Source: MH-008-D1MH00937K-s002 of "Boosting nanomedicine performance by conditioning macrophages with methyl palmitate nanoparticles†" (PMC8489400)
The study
The authors make roughly 200 nm nanoparticles (MPN) from methyl palmitate and albumin or serum, and test how pre-treating macrophages with them affects the cells and their handling of other particles, in culture and in mice.

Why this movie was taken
It appears to be one of the time-lapse recordings comparing untreated and MPN-treated (0.25 mM methyl palmitate) primary rat bone-marrow-derived monocytes/macrophages. Which condition this file shows is not labelled; file order weakly suggests the untreated control. It is a single bright-field panel with a 20× objective and no fluorescent marker; grey levels show cell outlines and internal texture only. In the treated condition, MPN were added 8 h after seeding and filming then ran for 16 h. The stated rate is 0.2 frames per minute (one per 5 min); the file has 168 frames, about 14 h at that rate, so exact timing is uncertain. No clock or scale bar is printed in the frames shown.

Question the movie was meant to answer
How do the cells' shape, margins and position behave over many hours in this condition?

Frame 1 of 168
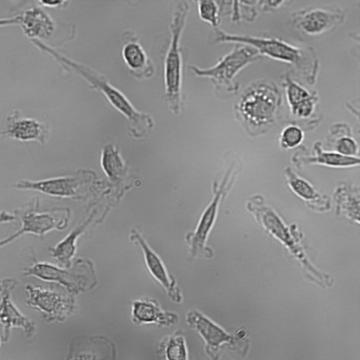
These are primary rat bone-marrow monocytes maturing into macrophages on a culture surface. A macrophage moves and samples its surroundings by polymerising branched actin at the front, pushing out a thin lamellipodium that often folds back as a ruffle, while myosin contraction and adhesion release pull in the rear. In other work the same actin machinery drives macropinocytosis and phagocytosis, so margin behaviour hints at how readily the cells take up particles. The recording should show how shape, margins and position change over many hours, with or without methyl palmitate nanoparticles; which condition this is remains unlabelled.

The cells are already attached and varied in form. Many are spindle-shaped, with a compact body, a flattened fan or lobe at one end and a narrow tail at the other, the layout of a polarised, probably migrating cell. Others spread in all directions with ragged, ruffled edges, and a few are round and refractile, so weakly attached, newly settling, dividing or dying. One broad cell carries a ring of bright vesicles around its centre, probably lipid droplets or large endocytic vacuoles, which bright-field contrast cannot separate. Open substrate lies between most cells, leaving room to crawl, though a single frame cannot show that they do.

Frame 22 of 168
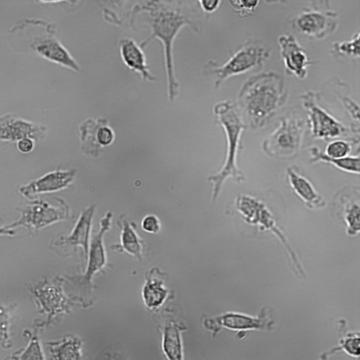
Over about 1 h 45 min at the stated rate, the macrophages repeatedly remodel and re-aim themselves, so the spindle shape is a passing state of migration. The long cell in the open area to the right first has its body nearer one end, then nearer the other, and finally trails a thin tail where it had earlier spread a lamella. The spindle cell near the centre moves toward the vesicle-filled cell, appears to back away and become star-shaped, then returns as a bipolar cell. Such switching probably reflects competing Rac-driven protrusions, with myosin contraction withdrawing the losers. Cells head in different directions, giving no sign of a shared gradient.

The vesicle-filled cell barely travels while its thin margin keeps changing; its vesicles brighten and fade, perhaps through focus as well as turnover. Beside it, a round cell, probably the same one as earlier, ends as a flattened disc, favouring reversible weak attachment over death.

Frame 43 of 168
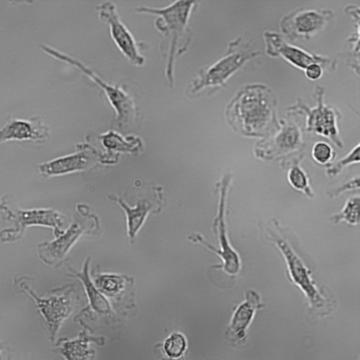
Over another 1 h 45 min or so, polarity reversal becomes a main way these macrophages change course: an old rear restarts protrusion and becomes the front. The cell at the upper left, which had fanned outward with a short tail behind, advances the opposite way within about 40 min and ends dragging a long tail where its front had been. The long-tailed cell to the right likewise builds a lamella at its former tail end but gains little ground. The central cell loses its spindle form, spreads, re-elongates sideways, then crawls away from the vesicle-filled cell. Such long tails suggest that myosin-driven rear release lags behind frontal actin growth.

The vesicle-filled cell stays put with protrusion all round its rim, so no front wins. Its vesicles brighten, vanish and return, while a stationary neighbour does not gain or lose contrast in step. A focus change across the whole field therefore explains this poorly; the vesicles probably shift in height as the cell flattens and thickens, or turn over. Its disc-shaped neighbour contracts, respreads, rounds and flattens again, supporting reversible adhesion. In the last 5 to 10 min a small round body, perhaps a dead or loosely attached cell, appears against the upper-right spindle cell and moves with it.

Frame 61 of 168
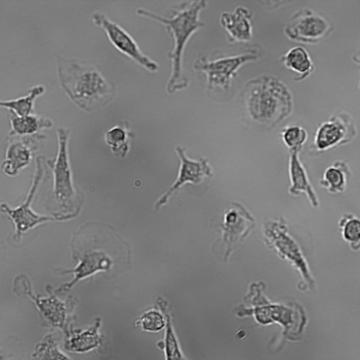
One macrophage very probably engulfs a small round body, the first uptake seen here. The body rides on the tip of the upper-right spindle cell, then lies inside its outline about 25 min after first contact. For the next 30 to 55 min it stays a discrete disc inside the cell, edged by a bright crescent as in a fluid-filled phagosome, while the cell crawls, shortens and rounds up. It travels with the host and does not reappear outside, which argues against overlap or departure. Whether the cargo was a dead cell cannot be told without a marker.

The other macrophages crawl persistently for tens of minutes and then repolarise quickly. Over about 90 min, the long-tailed upper-left cell stretches further forward, then within roughly 15 min opens a broad lamella at its old rear, retraces its path, pulls in the new tail and ends spread. Near the lower left, a spindle cell opens a huge thin veil within a similar time, probably branched actin freed to grow as rear contraction eases. The central cell crosses open substrate, meets a neighbour, then separates; contact inhibition of locomotion could explain this, but one encounter may be chance.

The vesicle-filled cell shifts only slightly. Its neighbour alternates between ball and flattened disc at one spot, sometimes within 5 min, so its rounding is a quickly reversible loss of spreading.

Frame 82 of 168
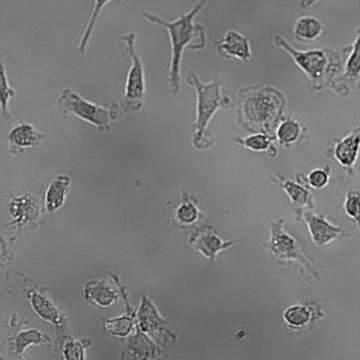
The macrophages keep crawling vigorously, with no obvious slowing some 6 h 45 min into the file. They head in different directions while a few cells hold their places, so their displacement is not stage drift. The spread upper-left cell, if tracked correctly, repolarises within about 20 min, extends a fan with a tail behind and moves toward the upper edge. The lower-left cell loses its huge veil, elongates, becomes star-shaped, then joins other cells while trailing a long thin process; the veil was therefore a brief burst of protrusion.

The macrophage that took up the round body remains fully motile. It leaves its rounded state, stretches into a spindle and carries the body as a dark sphere about two-thirds of its original width. The sphere is hard to distinguish after about the first hour. Digestion in a maturing phagosome would shrink it this way, though bright-field contrast cannot show acidification or degradation.

The three-armed cell at the top stays put while reshaping its arms, probably because opposing protrusions and adhesions balance. The vesicle-filled cell also stays, through all-round spreading. Near it, a round cell touching a spindle separates and flattens within about 20 min, showing that contact need not lead to engulfment.

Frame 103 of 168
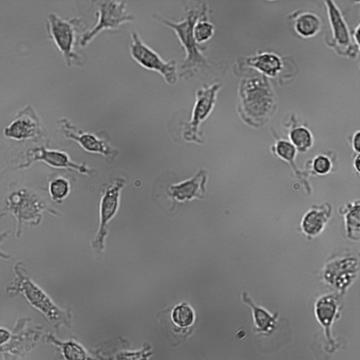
The macrophages form brief contacts and break them, with no visible fusion or engulfment, over about 1 h 45 min. The lower group that had gathered by the previous note disperses within about 15 to 35 min. Below the vesicle-filled cell, three cells line up touching, then separate within about 15 min; one stretches into a spindle and finally has a compact body dragging a long tail. Adhesions between these cells are therefore probably weak, while actin protrusion and myosin contraction keep pulling them apart.

Shape and travel are only loosely linked. The elongated lower-left cell keeps its axis but makes little net progress, so its protrusion probably has too little traction or is matched from both ends. A round cell in the lower centre stays round for over an hour without dividing, ending with a thin skirt, so it is still attached.

The vesicle-filled cell also stays put, but becomes oval as a neighbour touches its upper side, with its thin margin on the far side. Contact may locally suppress protrusion, though this is one moment.

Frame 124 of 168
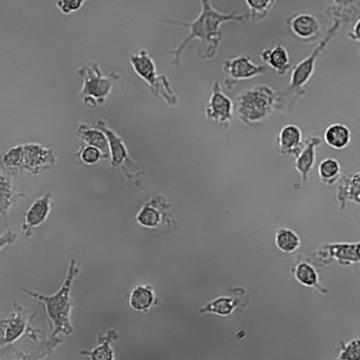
The macrophages switch between round, crawling and spread states, so rounding here can be a reversible pause. If tracked correctly, the round lower-centre cell extends a lobe within about 20 min, opens a thin veil, crawls away as a spindle, then rounds up again within about 15 min. Actin probably breaks its cortical symmetry, and contraction later pulls the protrusions in. The round cell near the upper-right edge stays put without dividing, so not every round cell remobilises on this timescale.

The elongated lower-left cell apparently ends its long bipolar phase with a broad veil, which then gives way to several narrow arms, as expected when competing protrusions remain anchored while the membrane between them retracts.

The vesicle-filled cell becomes round again, with a margin all round, after its upper neighbour slides along its side and leaves. That fits local contact deformation or suppression, but a later touch does not make it oval. The neighbour carries a rounded, clear-edged swelling for about 45 min, which could be a large vacuole, a bleb or an attached body. Just below, a small round cell meets a spreading cell, appears within its outline about 5 min later, and is no longer distinct within about 20 min of first appearing. A second engulfment is possible, but overlap followed by departure fits too. Motility shows no clear decline after about 10 h.

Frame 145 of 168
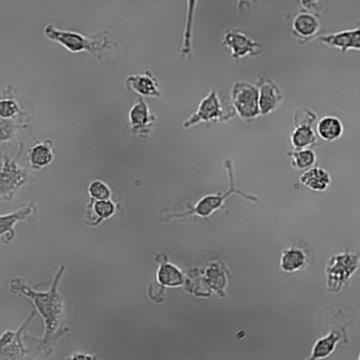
One round macrophage on the right probably dies by apoptosis, while its neighbours keep crawling. If tracked correctly, it is smooth and round for about the first 55 min, blebs within the next 15 min, and becomes a cluster of beads some 15 min later. Caspase-driven actomyosin contraction typically produces this sequence, although bright-field cannot confirm the pathway. A neighbour's thin tail reaches it before blebbing, and cells still touch the remains, but no engulfment (efferocytosis) is visible. Round cells here can therefore remobilise, stay round or die; one death says nothing about the condition.

The three-armed cell at the top seems to break its stalemate: it loses its extra arms, becomes a spindle and crawls over the upper edge, dragging a long tail. A cell below the vesicle-filled one moves away with a forked tail, probably held by two lingering rear adhesions.

The vesicle-filled cell stays, flattening where a neighbour abuts it, which again favours contact deformation.

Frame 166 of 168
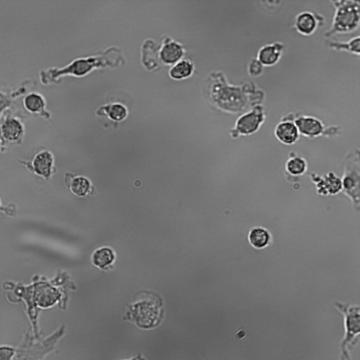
The apoptotic remains stay uncleared for another 1 h 45 min although living macrophages keep touching them, so contact alone does not trigger efferocytosis here. A small neighbour presses against the beaded cluster for most of the interval, then parts and ends round. A second cell, probably one that had just crawled away from the vesicle-filled cell with a long tail, squeezes in against the cluster, then moves to its far side and spreads there. As it does so the cluster stretches and its beads loosen, so adhesion to this cell may be tugging apoptotic bodies apart. Uptake of single beads could go unseen. Weak "eat-me" recognition, the cluster's size or immature phagocytic capacity are possible reasons.

The vesicle-filled cell spreads into a broad thin sheet within about 15 min while neighbours crowd it, later becoming irregular. Its right-hand neighbour stays distinct and crawls off, so the sheet is probably its own, from protrusion outweighing cortical tension.

The central forked cell straightens into a bipolar spindle within about 20 min, consistent with retraction of its losing branch. At the lower left a spindle cell meets the armed cell, rounds up and moves onto it within about 15 min, so their apparent compact, ruffled form is two cells overlapping.

Crawling and reshaping persist to nearly 14 h, without identifying the condition.

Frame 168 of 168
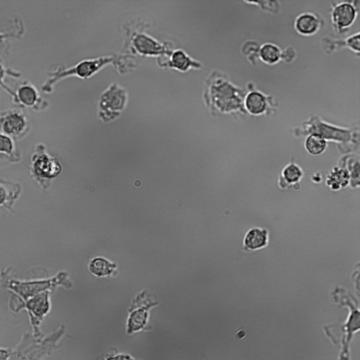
The apoptotic remains are now breaking up, probably pulled by the neighbour to their right. Within about 5 min most of the cluster shifts about one cell width toward that cell, leaving a small clump of beads where the near edge had been; it then moves partly back as the neighbour respreads against it. Adhesion to a moving cell would explain this, though no uptake is visible.

Living macrophages still repolarise within 5 to 10 min. A compact cell touching a round one opens a thin lamella on its free side, then flattens into it. The lower-centre disc narrows into a fan-fronted cell, and an upper round cell replaces one lobe with two opposed ones. The vesicle-filled cell's sheet becomes smaller as its neighbour moves around its side.

The two overlapping lower-left cells slide against each other and stay distinct, the armed one stretching its upper edge between two anchored arms. At the left, two cells touch, then share one refractile outline with bright internal gaps; overlap and engulfment cannot be separated before the movie ends.

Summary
These primary rat macrophages crawl by extending actin-rich lamellae at one end while myosin contraction and adhesion release draw in the other. They kept this up for about 14 h at the stated rate, switching between spindle, fan, star, veil-spread and round forms, often within 10 to 20 min. Between about 2 and 5 h, several reversed direction by opening a lamella at a former tail, so front and rear are temporary states. Neighbours repeatedly touched and separated, with no confirmed fusion or division. One macrophage very probably engulfed a small round body: it was touched from frame 42, lay inside the cell by frame 47, and was carried as a shrinking inclusion until about frame 77. A few later encounters could be engulfment or overlap. The vesicle-filled cell was an exception: it protruded around its whole rim and barely travelled, changing outline when neighbours pressed on it. Beneath this turnover, the population became more compact: clearly elongated outlines (width under 0.4 of length) fell from about 31% in the first 70 min to about 3% in the last 70 min. Compact cells still ruffled, and some respread. One round cell blebbed and fragmented at about 11 to 12 h, probably by apoptosis, and its remains were still visible at the end.

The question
The movie answers the question partly. Margins stay active and most cells change shape and position throughout: nearly every cell in frame 1 has moved or changed by frame 43. Cells move in different directions while a few hold their places, so large stage drift is not the cause. Median width-to-length ratio rises from about 0.53 to 0.73, although some long spindles persist. This is one field that cells enter and leave, and touching cells are measured as one outline. The paper's companion recording of the same kind (s001) shows no such loss of elongated outlines, and its cells change less between successive frames, several holding their places for hours. Neither file is labelled, so which condition is more motile, and whether nanoparticles cause the difference, cannot be told. Single-cell speed and persistence were not measured, and identities across long gaps are uncertain.

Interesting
1. The population becomes more compact while staying motile. This could reflect maturation, weakening adhesion, medium depletion or light stress. I am fairly sure of the shift, not of its cause; its absence in the companion recording suggests it is not inevitable. Shape tracking across several labelled fields, with fresh-medium and reduced-light controls and adhesion staining, would test it.

2. A small round body is taken up within about 25 min of contact, yet larger apoptotic remains persist for about 2 h despite repeated contact. At least one cell can therefore probably engulf, so target size, recognition signals or differences between cells may matter more than general incapacity. Free palmitate lowers efferocytosis by mouse bone-marrow macrophages (PMC9657837), but methyl palmitate particles may act differently. I am fairly sure of the uptake and that no whole-corpse uptake of the remains occurred, less sure about single beads or what the small body was. Annexin V, a caspase reporter and a pH-sensitive corpse label would test this, with MerTK blockade.

3. Old rears often become new fronts. Microtubules or remaining adhesions may keep the tail ready to protrude. I am confident that reversals occur, but the mechanism is a guess. Rac and RhoA biosensors, with myosin or microtubule inhibitors, could show whether relaxed rear contraction precedes the new lamella.

